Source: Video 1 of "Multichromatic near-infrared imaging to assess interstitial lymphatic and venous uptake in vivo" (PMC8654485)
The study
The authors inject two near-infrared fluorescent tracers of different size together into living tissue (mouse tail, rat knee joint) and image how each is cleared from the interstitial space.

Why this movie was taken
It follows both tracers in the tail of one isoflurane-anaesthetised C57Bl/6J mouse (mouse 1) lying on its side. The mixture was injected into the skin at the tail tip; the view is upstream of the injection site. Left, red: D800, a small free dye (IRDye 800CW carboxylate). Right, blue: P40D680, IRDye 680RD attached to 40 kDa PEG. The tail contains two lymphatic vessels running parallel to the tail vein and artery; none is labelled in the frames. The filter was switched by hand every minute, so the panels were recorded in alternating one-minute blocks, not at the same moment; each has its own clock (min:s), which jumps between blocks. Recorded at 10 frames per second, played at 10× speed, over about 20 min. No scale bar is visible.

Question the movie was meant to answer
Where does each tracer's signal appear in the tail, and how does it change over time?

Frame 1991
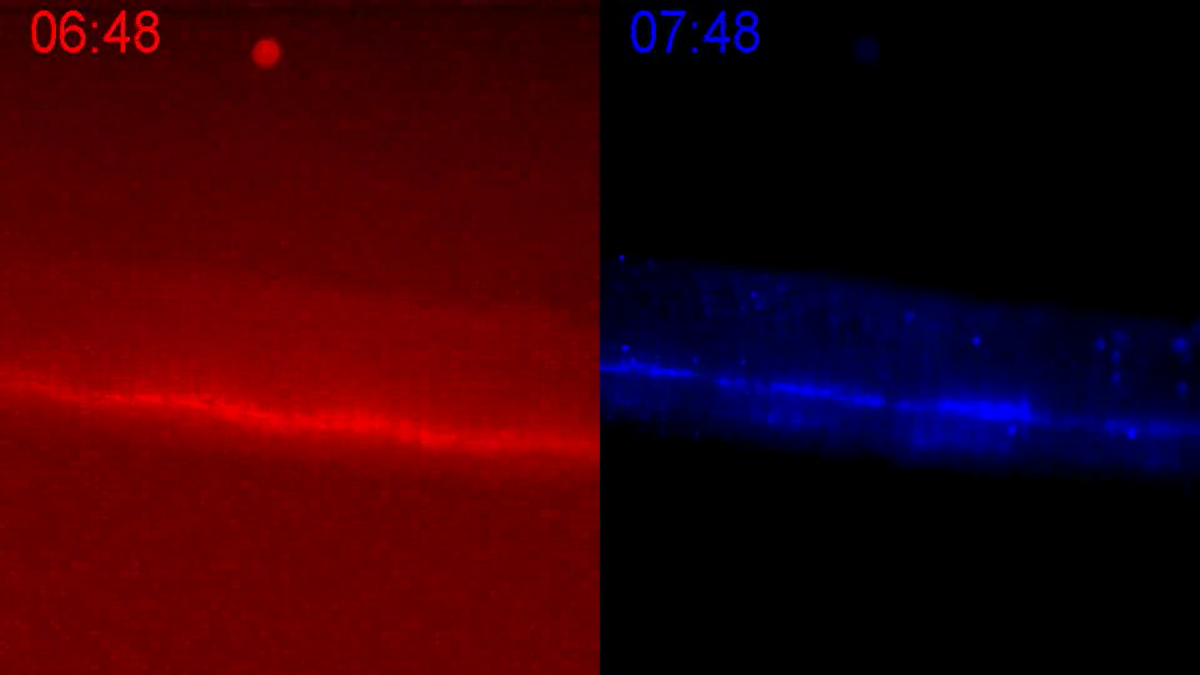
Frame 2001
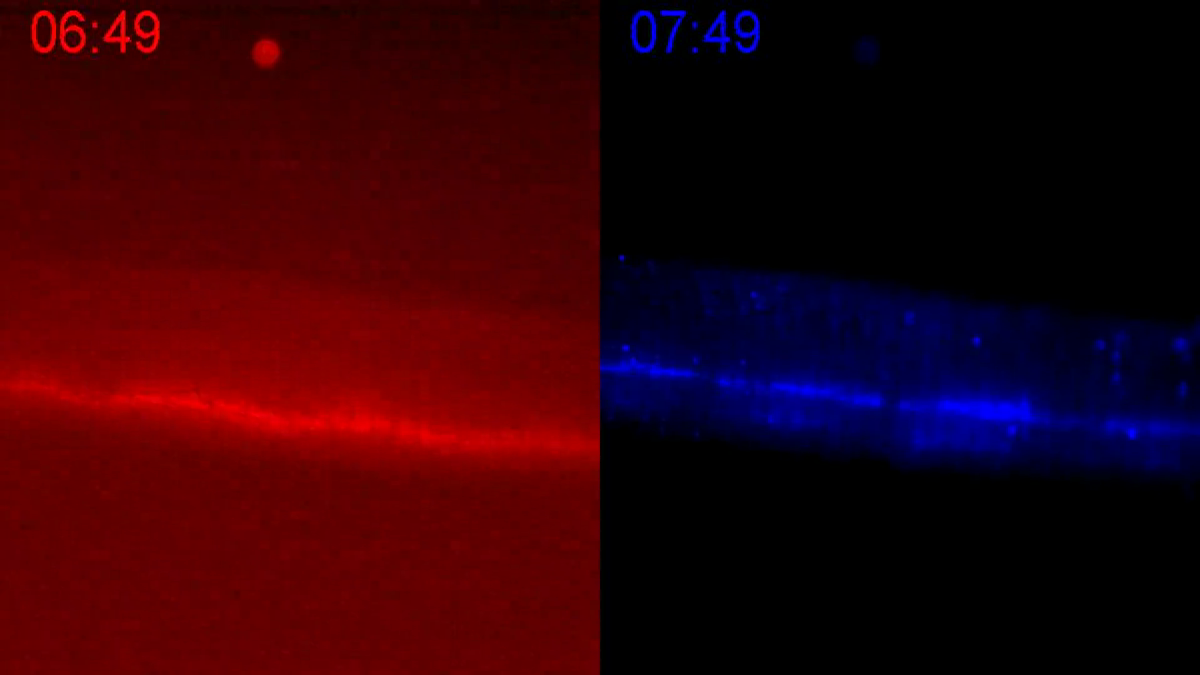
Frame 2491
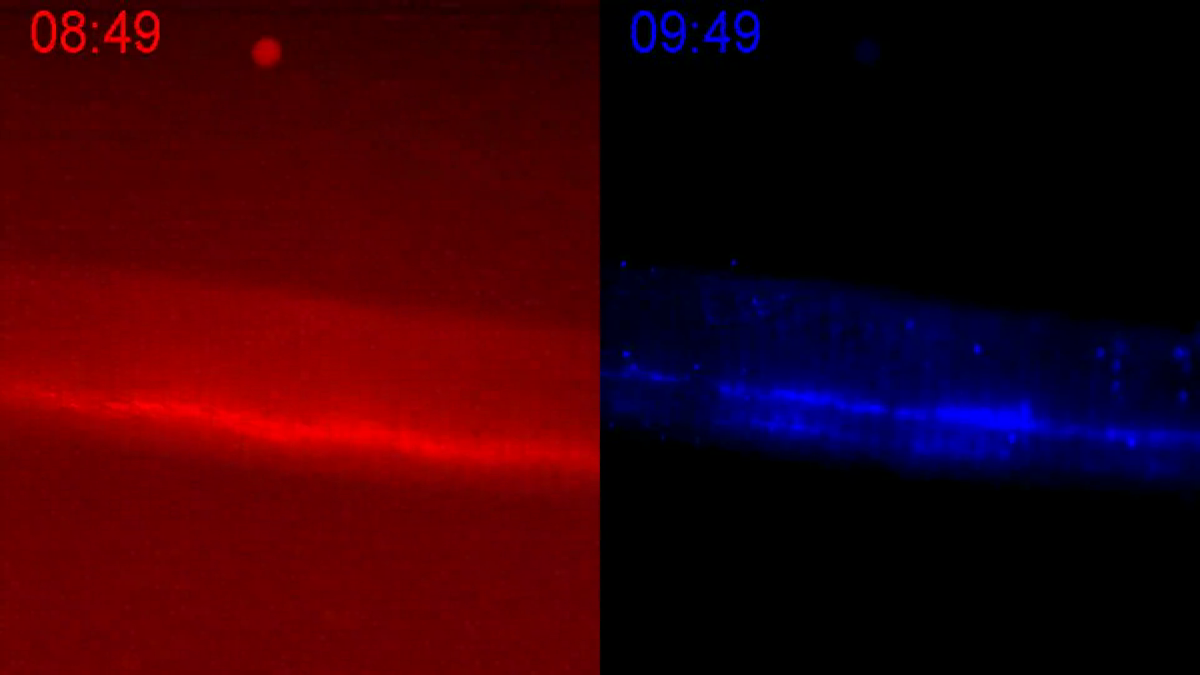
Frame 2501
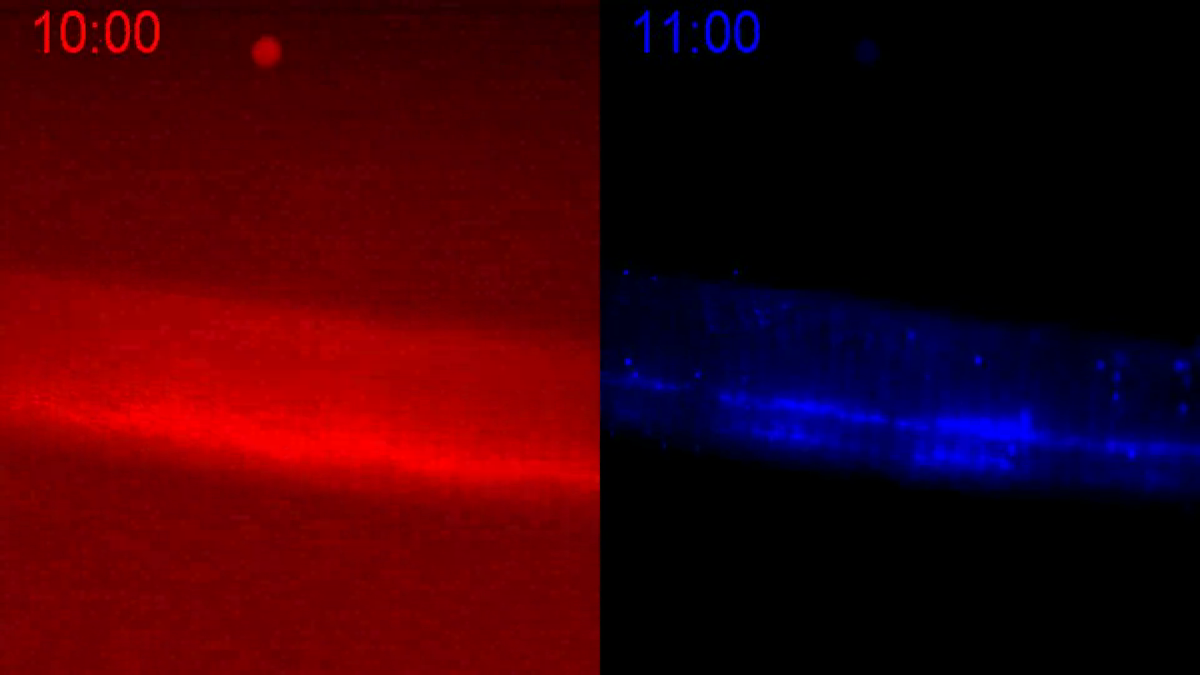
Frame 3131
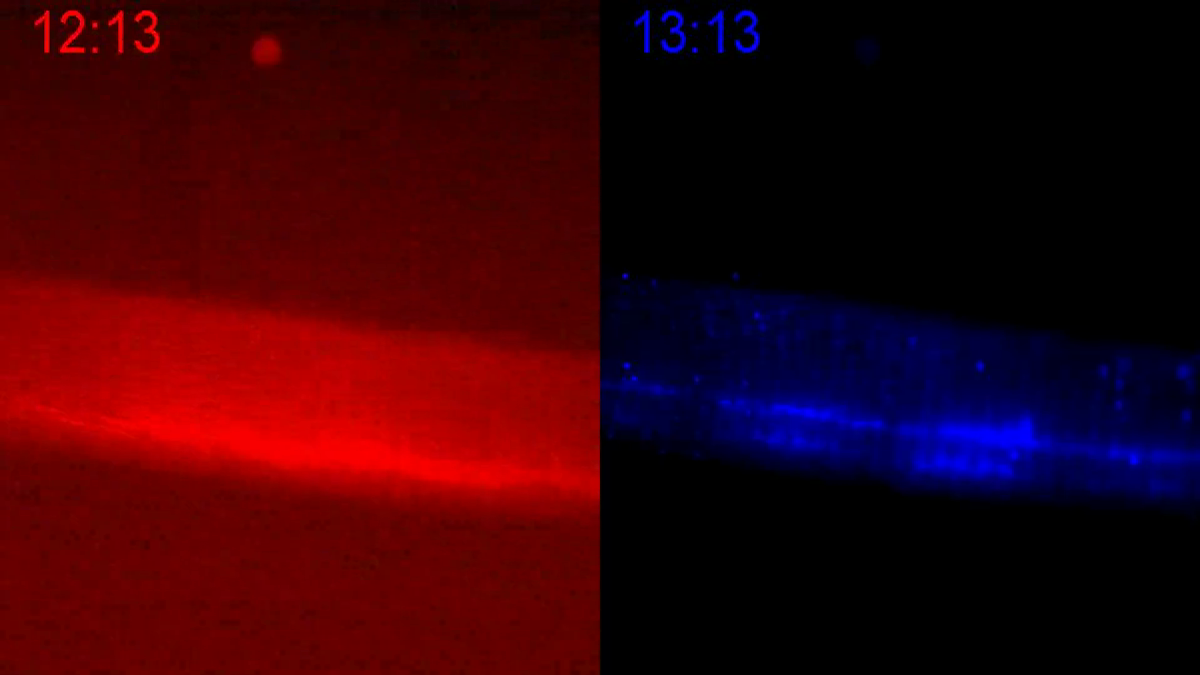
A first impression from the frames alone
Pumping loss, a step in tissue D800 and a tail shift fall in the same short window. Frames: the last full P40D680 packet crosses at 09:32-09:36 and none is seen from 11:00 on. Across the same block boundary D800 jumps. At 08:42-08:49 it is a crisp line in moderately bright skin, while at 10:00 it is a broad band in much brighter skin, and it changes less within either block. The tail also lies slightly lower in the field. Inference: one physiological or handling event could cause all three, such as deeper isoflurane, vasodilation with more skin perfusion, an animal movement or a refocus. If so, pump loss and faster capillary delivery would share a trigger, rather than pumping fading only because injected fluid drained. The clocks are offset by a minute and part of the window is unrecorded, so coincidence remains possible.

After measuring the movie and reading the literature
Lymph pulses fade as dye rises, tail shifts
In this one mouse tail, lymph pulses stop at about 10 minutes, near a modest extra rise in a small dye and a shift of the tail at a hand filter change; pulsing had already slowed, and a single shared trigger is neither shown nor excluded.

What cannot be tested comes first: there is one movie of one mouse, no anaesthesia or perfusion record, and the two channels were never recorded together. The cause of any coincidence is therefore open.

The pump loss is real. Clear lymph packets number 2, 3, 3, about 3 and 1 in the first five P40D680 blocks and none in 5 of 5 later blocks. A synthetic packet at a quarter of the last one's strength was found in 19 of 20 tests and in none when nothing was added; at 12% it was mostly missed. Loss was not a clean switch: packets came every 13-26 s until 07:44, the 09:00 block starts with 32 s of silence and holds one packet, and the 11:00 block has at most a weak swell.

The small dye does step, but modestly. Skin D800 rises 29.7 grey levels against about 17 in the two previous gaps. About a third is shared by the empty field, which brightened in that block alone. Corrected, the rate is 15.8 grey/min against 12.3 and 11.6, still the highest of nine gaps and faster than in both adjacent blocks. The line widens gradually as it nears the display ceiling, and blue texture shows no refocus.

The tail shift counts against my first reading. The tail drifts all through the movie, but in the D800 channel it moves 16-17 px across this gap, the largest of six measurable gaps. Only 4 px of that is seen while P40D680 was being recorded inside it; the rest falls in the seconds when the filter was changed by hand, most of it, by inference, at 09:49-10:00. That suggests handling or a small movement; it does not say which.

The printed mouse 2 trace cuts both ways. Packets return near frames 8150 and 9150 while D800 keeps climbing, against a lasting link; but packets thin out soon after D800 leaves its plateau (by eye). Both mice slow at a similar time after injection, as bolus decay would give. In mouse 1 the figure's D800 jump at this gap looks as large as or larger than the previous one.

The most likely account is three ordinary things close together: pumping fading after the injection, as the source says and a rat-tail study shows in milder form (PMC3744037); small dye accumulating; and a displacement with a light offset around a filter change. I put this at about 65%, and the single-event reading, which would be the new part, at about 12-15%. A side point for the authors: Fig. 3d gives near 3 packets/min late in all four mice, while this movie shows 0 clear packets in 5 late blocks.

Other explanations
A. One shared physiological event (deeper isoflurane, vasodilation, arousal), about 15%. For: D800 and tail steps both largest in the same gap, next to pump loss. Against: for an instantaneous event the tail jump leaves mainly 09:49-10:00 (or 08:49-09:00), and the D800 excess is modest; pumping was slow before the later window. An event at 08:49-09:00, or one lasting minutes, is not excluded. PMC13568506 cites inhibition of mouse pumping by isoflurane but its own rat results are mixed.
B. Handling at the filter switch moved the tail and altered the light, giving the tail step and part of the D800 step, and also stopped pumping, about 12%. For: timing at the switches and a one-block background rise. Against: packets persisted through 9.5-px shifts in each of the first two gaps; no refocus in blue texture. Handling for the tail and optical parts only is part of the best explanation.
C. Strong packets continue unseen (tracer depleted or saturated), about 5%. Against: late line levels of 54-157 are like those when packets were seen; 25% packets recovered in 19/20. Packets at about 12% or less are not excluded.
D. Bleaching during D800 blocks with recovery in gaps, about 3% as main cause. The corrected gap rate beats both adjacent blocks clearly in 3 of the 7 gaps from block 2 on (narrowly in a fourth), but within-block slopes stay positive. Not separable here.

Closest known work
PMC8654485 (source, opened): plots this animal's loss of packets and D800 rise and says contractions are less dynamic later. Not in it: the packet count by block, the tail jump at the switch, the background offset, or any link. PMC3744037 (opened) is nearest outside: rat tail NIR, packet frequency and velocity peak around arrival then taper to a lower steady state, ascribed to bolus delivery; differs in species, anaesthetic (fentanyl/droperidol/diazepam), one tracer, and taper not silence. PMC13568506 (opened in passages): anaesthetic affects rat pumping metrics; no second tracer or coincidence reported in the passages read. Left as new: only the untested coincidence in one animal.

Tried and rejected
Refocus: blue fine texture unchanged (red focus not testable). Lost sensitivity: synthetic 25% packet found in 19/20, 0/20 with none added. Packets left in the lower vessel only: silent too. My first claim that the tail shift was ordinary drift: rejected by the D800-channel edges. Late tail jump as an equal control without a dye step: withdrawn. Mouse 2 as a clean counterexample: downgraded to equivocal. D800 line position in blocks 0-1: unusable, tail not above background. One script failed on an edge case and was repaired. Fig. 3c could not be digitised and is read by eye. Movie values are 8-bit with unknown scaling and the vein is near the ceiling, so only skin ROIs give rates. No literature search linked the three events.

